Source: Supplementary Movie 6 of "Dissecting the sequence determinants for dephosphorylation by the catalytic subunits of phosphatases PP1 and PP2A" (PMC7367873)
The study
The authors examine which phosphorylation sites the catalytic subunits of the phosphatases PP1 and PP2A act on, using peptide libraries, phosphoproteomics and cell experiments. One protein they follow is GAB2, a docking protein in growth factor receptor signalling. In live cells they compare EGF, PDP-Nal (a peptide that frees active PP1 from its complexes) and PDPm-Nal, the control peptide, in which Val and Phe of the PP1-binding motif are replaced by Ala.

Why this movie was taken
It is the PDPm-Nal condition in Caco-2 BBe1 cells, a human colon cancer line. Serum-starved cells transiently express GAB2 tagged with the red fluorescent protein mKate2, shown in grey; brighter means more tagged GAB2. Live confocal imaging, single panel, one frame every 15 s, with the clock printed from 0 to 720 s (49 frames). PDPm-Nal was added after frame 3 (45 s), to a final 50 µM. Scale bar 25 µm.

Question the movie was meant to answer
Does the distribution of tagged GAB2 within the cells change after the peptide is added, and if so, where and when?

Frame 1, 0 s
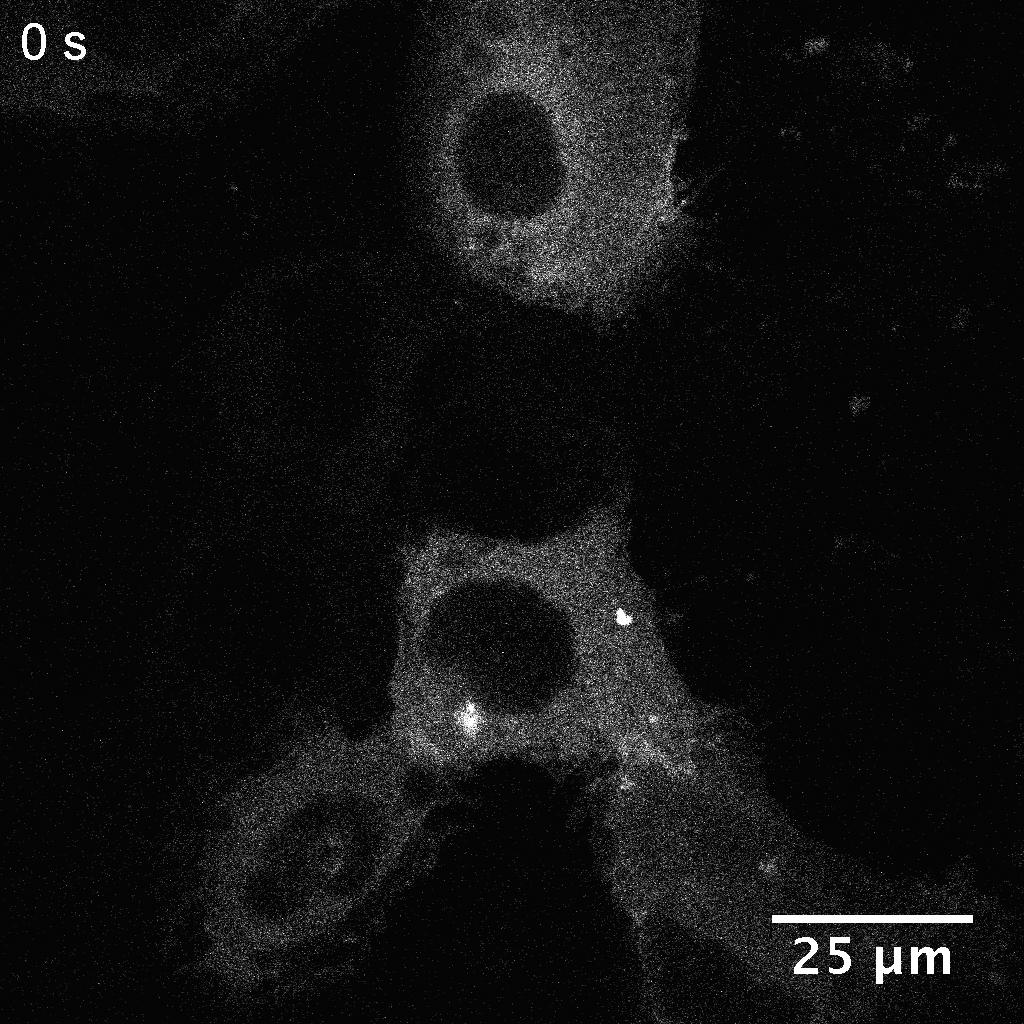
GAB2 is a docking protein that waits in the cytosol and, in growth factor signalling, is brought to the plasma membrane, where its PH domain binds PIP3 and Grb2 links it to activated receptors. There its phosphotyrosines recruit SHP2 and PI3K. Other work shows that serine/threonine phosphorylation lets 14-3-3 proteins bind GAB2 and loosen its hold on Grb2, so a phosphatase removing those phosphates could favour membrane docking. The experiment asks whether PDPm-Nal, which should not free PP1 because its docking motif is mutated, leaves GAB2 where it is. Any shift here would point to effects of peptide addition other than PP1 release.

Before peptide, these starved cells hold GAB2-mKate2 mainly in the cytosol. The signal is diffuse and grainy, the nuclei of the upper and central cells are largely empty of it, and no continuous bright rim marks their edges, as expected with little receptor input. Expression differs between neighbours, as transient transfection produces. The central cell already carries two intense spots, probably aggregates of overexpressed protein or tagged protein in endolysosomes, and a brighter streak lies where it meets its lower neighbour, perhaps overlapping or folded membrane. These features predate treatment, so they cannot count as responses.

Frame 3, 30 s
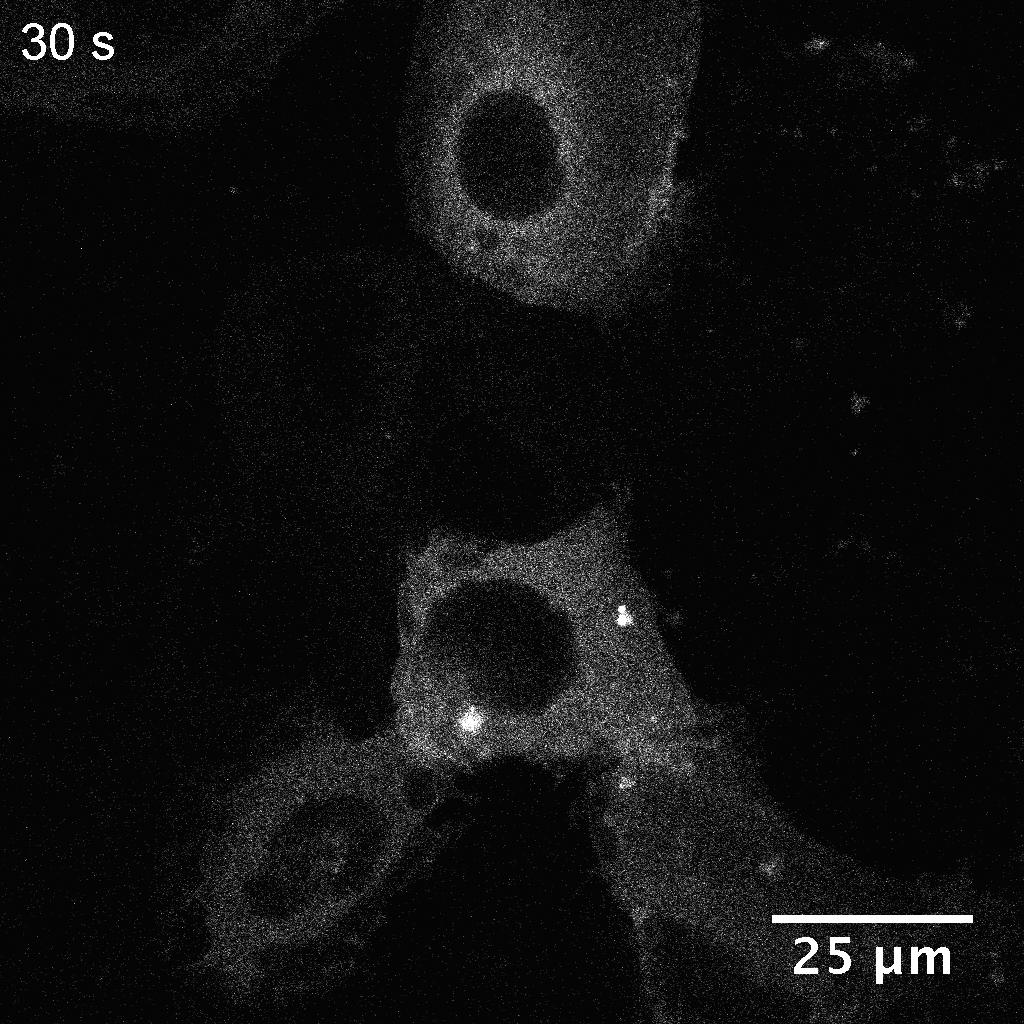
GAB2 stays cytosolic through this last stretch of baseline. It remains diffuse around the dark nuclei of the upper and central cells, and no cell builds a continuous rim. PDPm-Nal is not yet present, so nothing here can be a peptide response.

The upper cell keeps remodelling one side even without serum: small, GAB2-bearing protrusions change shape there by 15 s. They are probably ruffles or filopodia driven by basal actin turnover, and their brightness may simply reflect folded membrane and the cytosol within it rather than PIP3-dependent docking.

By 30 s that cell looks dimmer and wider on its opposite side, its protrusions are less distinct, and the streak where the central cell meets its lower neighbour has faded. Because separate cells change together within one frame, a small focus shift is likelier than GAB2 loss or sudden spreading. The central cell's two intense spots persist in place, which fits aggregates or endolysosomes better than transient signalling sites.

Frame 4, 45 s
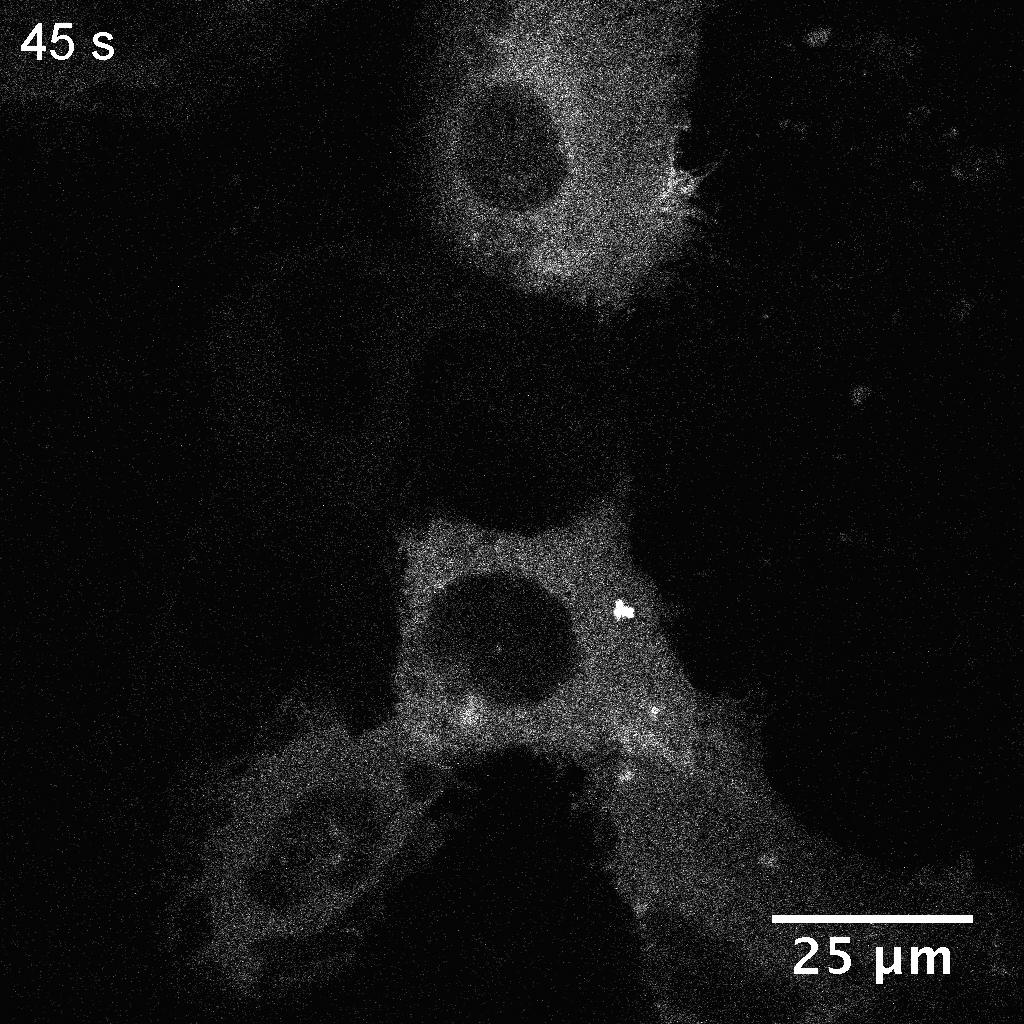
GAB2 remains cytosolic as PDPm-Nal goes in, still diffuse around the nuclei and without a continuous rim in any cell. Peptide was added after the 30 s frame, and all the cells jump together by about 0.9 µm between 30 and 45 s, as adding liquid to the dish would cause. This frame is therefore the first seconds of exposure, too early to expect a peptide effect.

The upper cell again shows fine, GAB2-bearing spikes on the side that was remodelling before. They resemble filopodia or retraction fibres, probably actin-based, and need not mean that GAB2 has docked at PIP3. That cell's cytosol brightens while its opposite flank fades, its nucleus looks less empty, and one of the central cell's two intense spots dims. Coming with the jolt, these changes suggest another optical section rather than GAB2 entering the nucleus or an aggregate dissolving within 15 s. The spikes' return also supports the earlier view that the cell had not lost them at 30 s.

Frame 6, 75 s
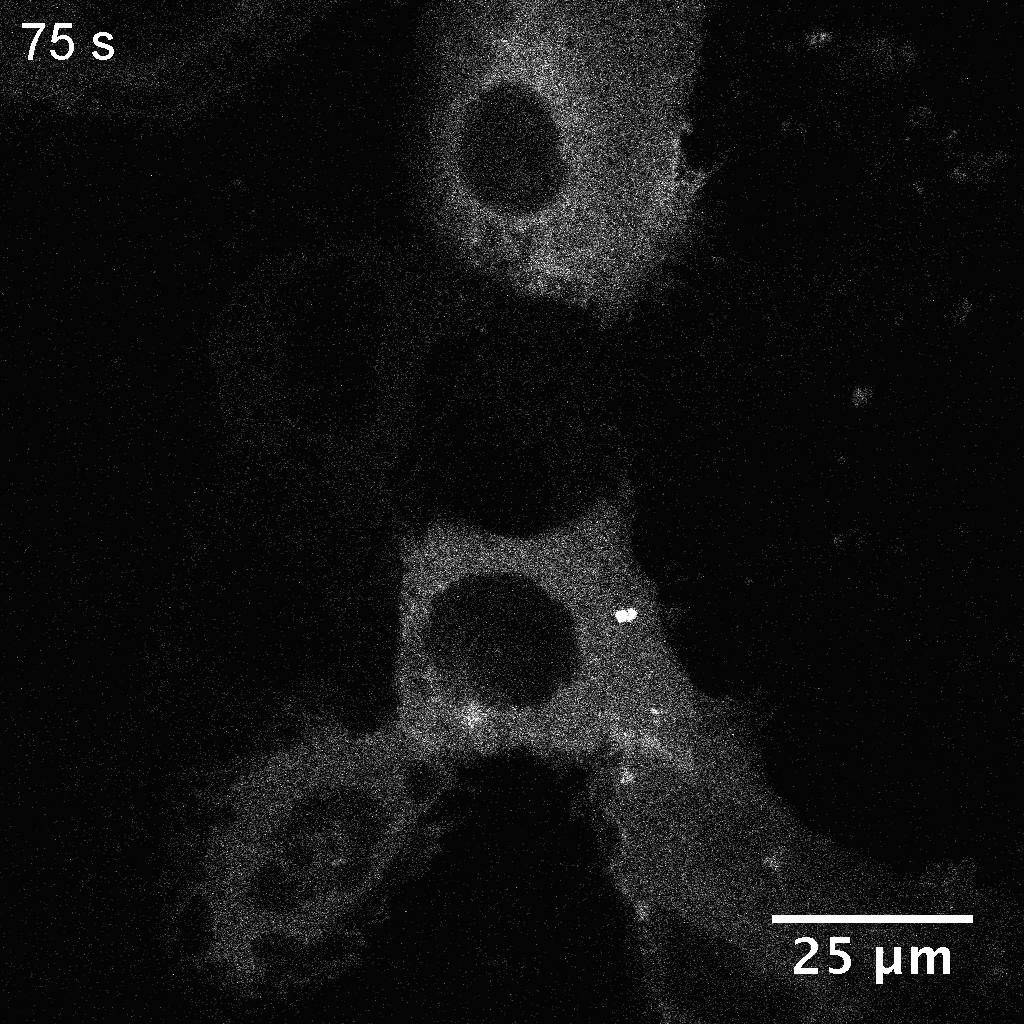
GAB2 stays in the cytosol through the first half minute of PDPm-Nal exposure. No cell gains a continuous rim or new membrane patches, so adding the peptide has not triggered immediate docking. This is the expected result for a peptide that should not bind PP1, but it is still weak evidence, because the peptide needs time to mix and enter cells.

The upper cell's spiky edge keeps its bright, bushy base at 60 s, though dimmer than at 45 s. By 75 s the bush has thinned to a bright margin and a few thin protrusions. They may be retracting through ordinary actin turnover. However, the nuclei of the upper and lower-left cells also become more sharply outlined as the dish settles from the addition, so a slightly different optical section could explain part of the loss. The upper nucleus darkening again supports the view that GAB2 had not entered it at 45 s.

The central cell's brightest body changes from a three-lobed cluster to a pair of lobes, more like adjoining vesicles or clumps rearranging than a single rigid aggregate.

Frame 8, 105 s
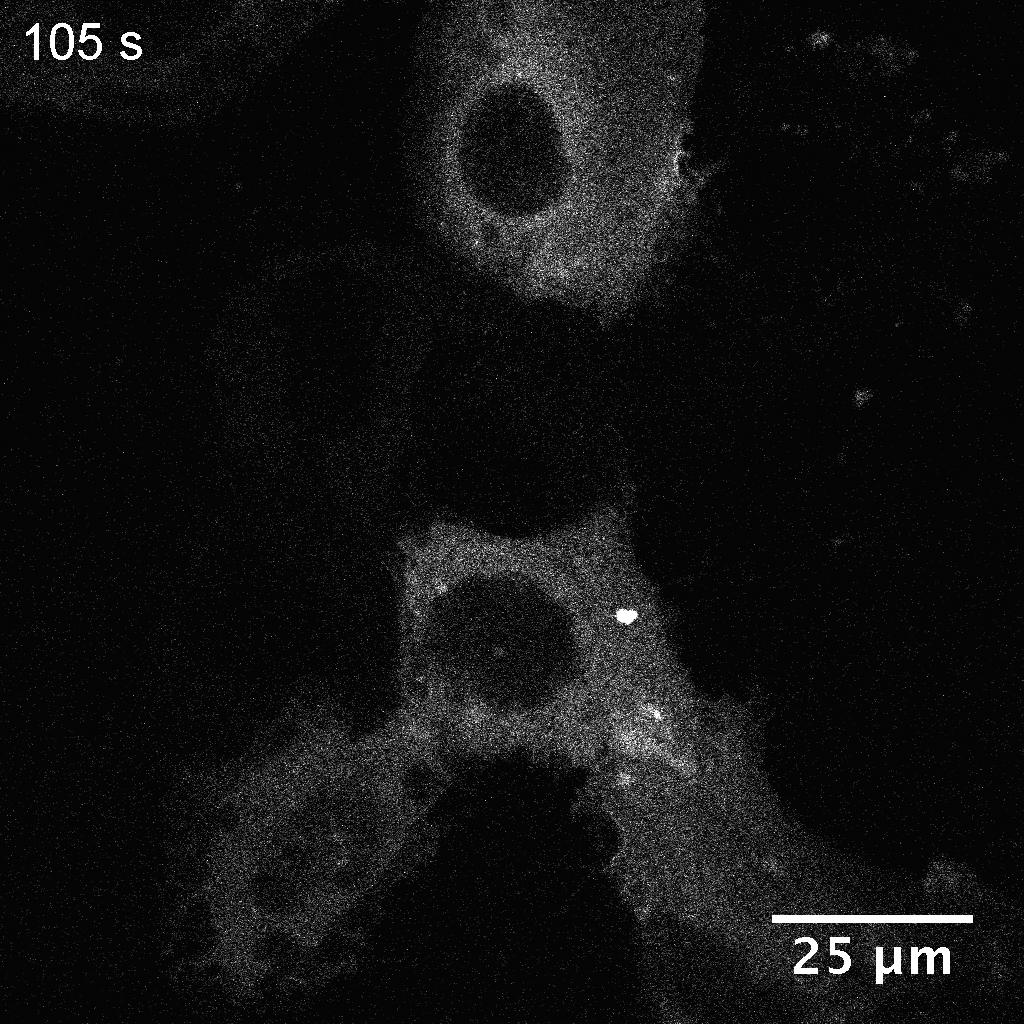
GAB2 stays in the cytosol a minute after nominal peptide addition: no cell builds a continuous rim, and the upper and central nuclei still largely exclude it. The control peptide has therefore not triggered docking so far.

Little changes until 90 s. By 105 s, the central cell's patch beside its nucleus fades, while the streak and small spot at its contact with the lower neighbour brighten and the lower-left nucleus blurs. The streak was present before peptide, so its return, alongside changes in separate cells, suggests a shifted optical section rather than GAB2 recruited to the contact. A faint dot over the central nucleus is probably part of the same shift.

The lower-right cell's inner edge now has a rounded indentation and fewer bright beads, which could be local retraction or a different height through its margin. The central cell's paired lobes merge into one compact body, perhaps vesicles or clumps pressing together, though saturation could hide a gap.

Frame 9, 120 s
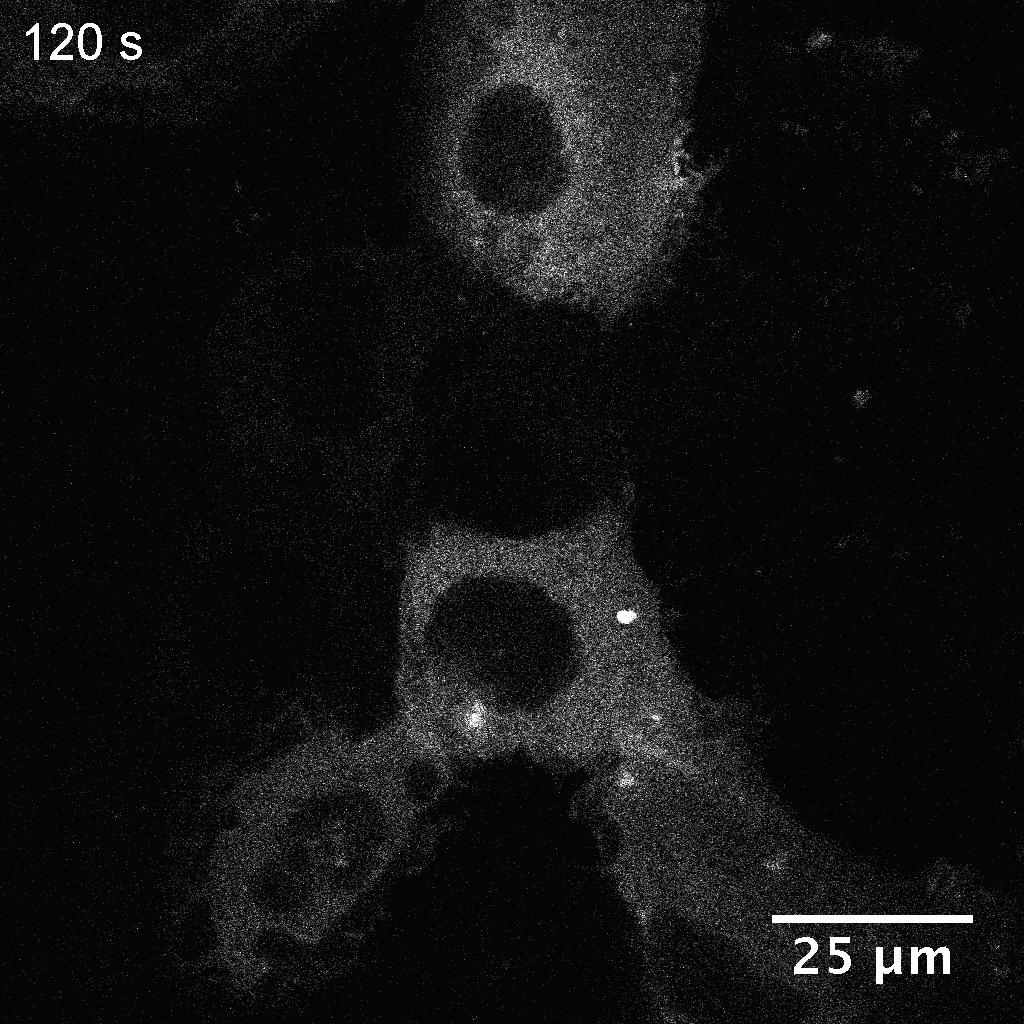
GAB2 remains cytosolic at 75 s after nominal peptide addition. No cell has a continuous rim, and the upper and central nuclei still exclude the protein, so the control peptide has yet to produce docking.

The central cell's perinuclear patch, which faded at 105 s, is bright again, while the streak at its contact with the lower neighbour weakens and the lower-left nucleus regains its outline. This joint reversal in separate cells supports the earlier reading of a shifting optical section: the patch and the contact streak probably sit at different heights. GAB2 shuttling between them within 15 s is less likely. A round, GAB2-poor body near the lower-left cell's junction with the central cell is also clearer, perhaps a vacuole.

The upper cell's edge again carries a bright, curled base with short spikes, probably continuing actin-based ruffling like that seen before peptide. The central cell's brightest body stays compact, so its lobes have not separated again.

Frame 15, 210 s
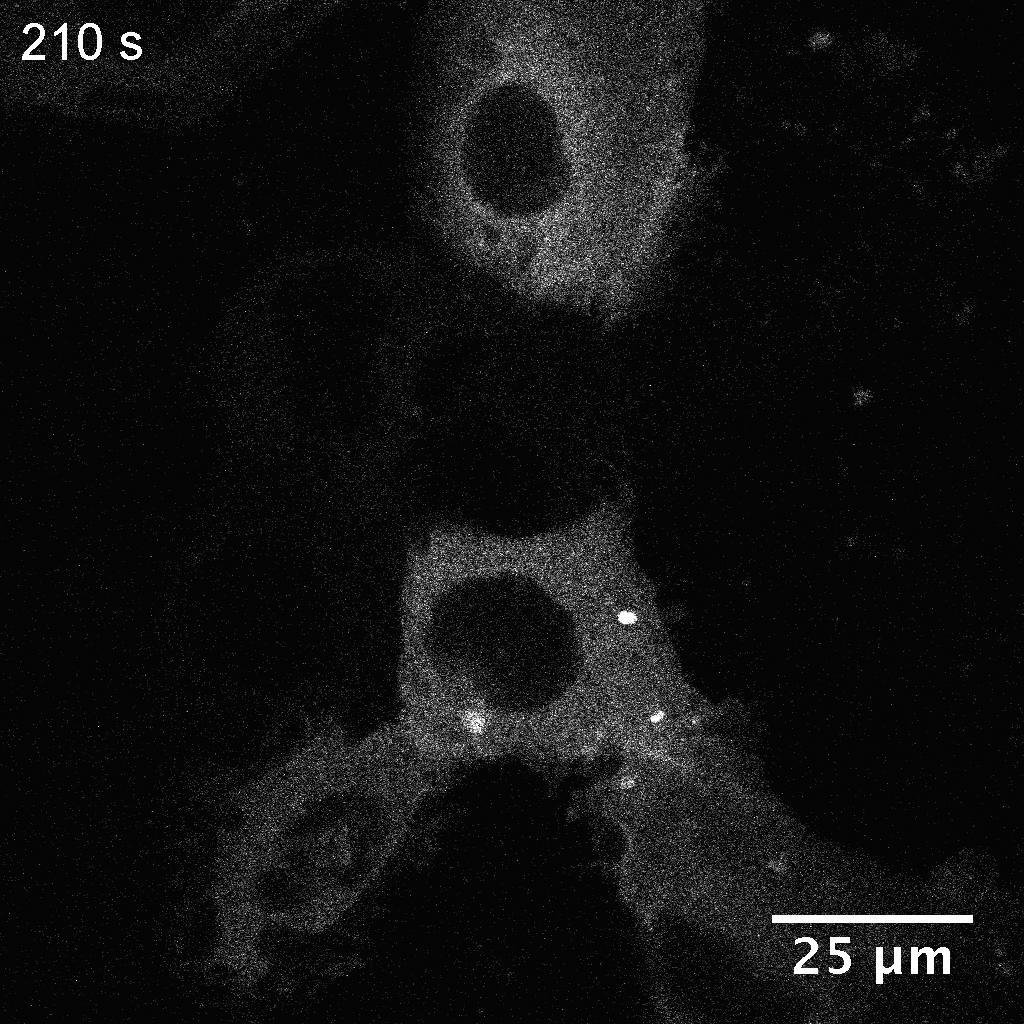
GAB2 stays cytosolic through 165 s of PDPm-Nal exposure. The upper and central nuclei still exclude it and no cell has built a continuous rim. This is not yet a strong negative: in companion Caco-2 BBe1 movies EGF draws GAB2 to the edge within about 30 s of addition, but PDP-Nal does so clearly only after about 400 s.

In the central cell near its contact with the lower-right neighbour, a small GAB2 spot is faint until 135 s, brightens from 150 s and is elongated by 210 s. A second dot, about 5 µm away, appears around 180 s and dims by 210 s. The first spot also brightened briefly when the section shifted at 45 and 105 s, so it was probably already just outside the plane and is now moving in. Coalescing endolysosomes or clumps, or recruitment to a vesicle, cannot be excluded, but GAB2 is not spreading along the membrane.

The upper cell's curled edge opens into a thin loop by 150 to 195 s and fades gradually, as a ruffle taken apart by actin turnover would. The lower-left cell's presumed vacuole narrows at 180 to 195 s and is gone at 210 s. The rest of the field is steady then, so local closure or collapse of the vacuole is likelier than a focal shift.

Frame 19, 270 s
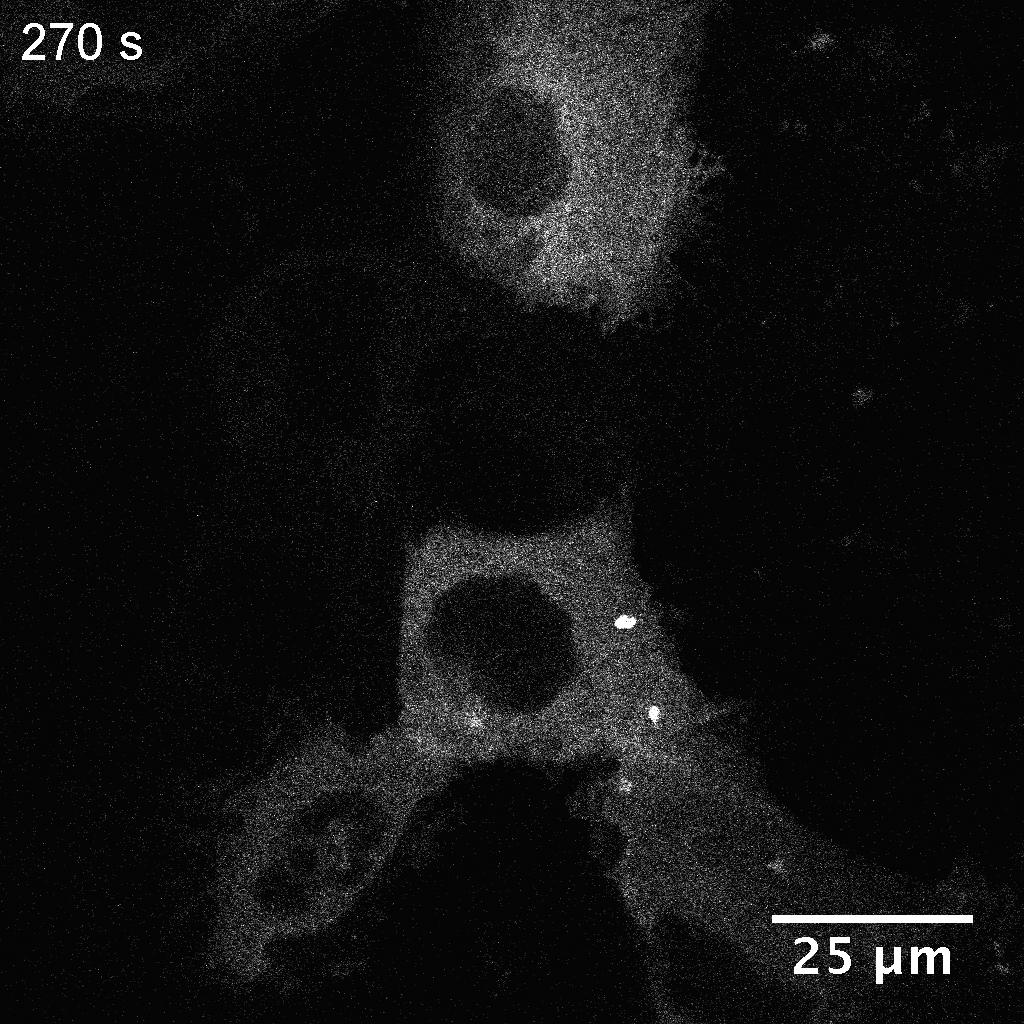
GAB2 remains cytosolic 225 s after PDPm-Nal addition. No cell builds a continuous rim, so the control peptide still produces no visible docking.

At 270 s the upper cell's cytosol and ruffling edge brighten, its opposite flank dims and its nucleus looks partly filled. The same combination appeared at 45 s and then reversed, so a shifted section that mixes in cytosol above or below the nucleus is likelier than nuclear import. The central and lower cells do not change in this frame; the focus can wobble within one slow scan, so cells recorded at different moments need not shift together. The small loop and spikes at that edge were already present at 225 to 255 s, so they have not just returned.

The central cell's perinuclear patch shrinks to a small spot from 240 s. The spot near the lower-right neighbour grows, stays bright and turns from oblique to nearly upright by 255 s, while the large body lengthens. Both probably are vesicles or protein clumps rotating or rearranging. The spot's persistence makes a passing focal effect less likely, but does not show receptor-driven recruitment.

